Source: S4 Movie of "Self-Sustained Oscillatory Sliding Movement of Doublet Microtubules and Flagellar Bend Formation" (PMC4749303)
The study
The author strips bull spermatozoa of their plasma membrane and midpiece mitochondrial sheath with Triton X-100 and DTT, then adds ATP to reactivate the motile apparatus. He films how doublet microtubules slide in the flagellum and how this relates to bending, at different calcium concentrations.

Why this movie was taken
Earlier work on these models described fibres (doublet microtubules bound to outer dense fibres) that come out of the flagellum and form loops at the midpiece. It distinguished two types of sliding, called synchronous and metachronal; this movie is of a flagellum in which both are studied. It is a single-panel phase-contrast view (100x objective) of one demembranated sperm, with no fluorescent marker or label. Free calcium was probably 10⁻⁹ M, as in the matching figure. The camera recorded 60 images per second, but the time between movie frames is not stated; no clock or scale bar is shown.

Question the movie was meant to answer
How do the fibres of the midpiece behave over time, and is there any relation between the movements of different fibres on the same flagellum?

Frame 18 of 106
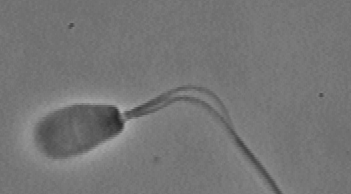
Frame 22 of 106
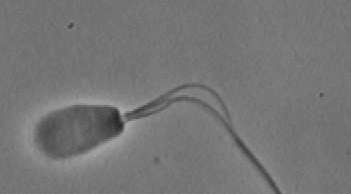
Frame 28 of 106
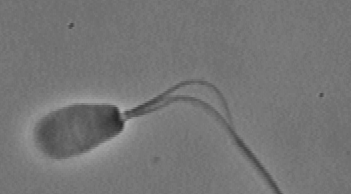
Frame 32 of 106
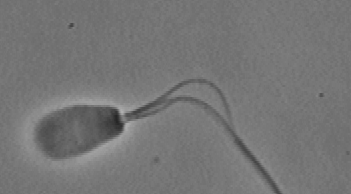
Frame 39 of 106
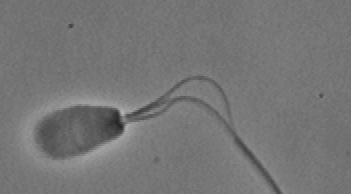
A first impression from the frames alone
Two fibre groups on one flagellum slide back and forth with a delay between them. Seen: the convex loop plateaus near frames 44-51 and shrinks from about 53. The concave loop is largest near 65-75, eases from about 80 and collapses after 101. The pair therefore lengthen together, move oppositely, shorten together and diverge again. Inference: this order suggests two oscillators with similar period and a phase lag of very roughly one fifth of the movie, rather than in-phase sliding or strict half-cycle alternation. A lag between doublet groups on opposite sides, with almost no bend travelling, would mean phase relations can persist without a beat. Only about one cycle is visible, so a stable lag is not shown.

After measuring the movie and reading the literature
Two sperm fibre loops slide a quarter-cycle apart
On one stripped bull sperm tail, filmed for one cycle, a large loop of fibres slides out and back and a small loop on the other side follows about a quarter of a cycle later; the source paper already plots this but describes it as taking turns.

Bull sperm stripped of membrane and midpiece sheath can push fibres out of the midpiece as loops and draw them back. Here a long loop on the convex side of an almost stationary bend and a short loop by the neck on the concave side both do so, and the first reader saw the short loop run late.

What could not be tested comes first. The movie holds one cell and one cycle, so a stable lag cannot be shown. Of three other movies opened, one (S5, beating) has both loops; it did not repeat the quarter-cycle lag and gave a noisy trace nearer half a cycle. Causes were not tested.

In this cell the delay is seen. The long loop peaks at frame 47 and is smallest near frame 99. The short loop's excess length is greatest in frames 67-82. Three pairings give 23-27 frames, with intervals spanning 19-32: 0.20-0.27 of a cycle. Two measures of one loop agree within 0.3 frame, and an injected 25-frame lag is recovered, though a 50-frame lag is not. Antiphase is opposed by the loops growing together in frames 28-44 and shrinking together about 78-99. The reader's joint lengthening fails for frames 18-28.

The main worry is neck rocking. It has the short loop's timing, correlates 0.93 with its length, and removing it halves the contour amplitude. Yet the phase stays at frames 71-77, the middle strand hardly lengthens, and focus is steady. Rocking contributes, but is unlikely to be all.

The interpretation is partly supported. A lag instead of strict alternation is seen; two oscillators is inference. A hand-over between sites, as in the paper's Fig 6, or a delayed passive response also fits. Fig 1 shows each kind of loop oscillating in a cell where the other is not evident, which weakens both.

The source paper already holds the data. Fig 3B is evidently this sperm, and Fig 3D plots both loops with the delay visible; Fig 3C shows it in another arrested sperm, so two of two plotted. By-eye fits give about 0.27 (poor fit) and 0.32 cycle. The text says "alternately actuated" and never names the delay.

Left over is a contrast: two of two bending cells, Figs 4B and 5B, are near antiphase. With different cells, different baselines and a lag that drifts between two cycles in Fig 3D, this is a weak lead. Searches found no other report of this phase, but the author's earlier papers were not available. Overall: real in one cell, already plotted, modest interest.

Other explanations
1. Strict alternation (half cycle), as the text says. Against in S4: lag 0.20-0.27 cycle; loops share direction in 28-44 and about 78-99. For: both plotted bending cells, Fig 4B and Fig 5B, are near antiphase. For this cell about 5%.
2. Neck rocking or bundle rotation moves the concave strand. For: neck motion has the same timing and correlates 0.90-0.93 with the concave length; removing it halves the contour amplitude. Against: concave strand gains about 5-6 px over a middle strand of nearly constant length (62.4-62.9 px), far more per neck movement than the middle strand (1.60 vs 0.31); its darkness (-18.6 to -20.6) and width (3.6-3.9 px) do not change as from a large focus shift; phase survives regression. Modest out-of-plane rotation is not excluded. The author's displacement, also a projected length difference, shares this weakness. Main cause about 15%; contributes to amplitude likely.
3. Delayed passive response of the small strand to the large loop. For: fixed order, small size, common period. Against: it keeps growing for about 20 frames while the large loop shrinks, and in one other cell a small loop oscillates with no large loop evident (Fig 1B). About 20%, not excluded.
4. Tracing, drift or editing artefact: under 3%.

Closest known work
Nearest: PMC4749303 (opened; the source). Same cell and same traces (Fig 3D); what is left as new is only the number for the lag (0.20-0.27 cycle in one cycle), and the remark that 'alternately' is loose for this cell.
PMC9232216 (opened, passages): two microtubules with opposed dyneins and DNA crosslinks oscillate; also cites frayed doublet pairs. Same: oscillation without axonemal regulation. Differs: no phase between two doublet groups of a flagellum.
PMC6249098 (opened, passages): review of switching between opposite sides; differs: no measured lag without bending.
PMC8217517 (opened, passages): bull sperm basal sliding with head kinking; bears on the neck rocking, not loop phase.
PMC10310797 (not opened; abstract opening only): oscillatory forces in doublet bundles.
The author's earlier papers were not found in this collection and are unchecked.

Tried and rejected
Minimal-path trace of the convex loop: backtracked, jumps of tens of px, replaced by rays and column gaps. S5 lower-loop gap: strongest period 27 frames against 16 for the large loop, r 0.02; its 0.46-cycle phase is only a hint. Estimator control at a 50-frame lag failed. Claim of a stable lag: dropped (one cycle; drifting onset in Fig 3D). Preference for hand-over lowered after Fig 1B. Micrometre values not given: no scale bar in the movie.

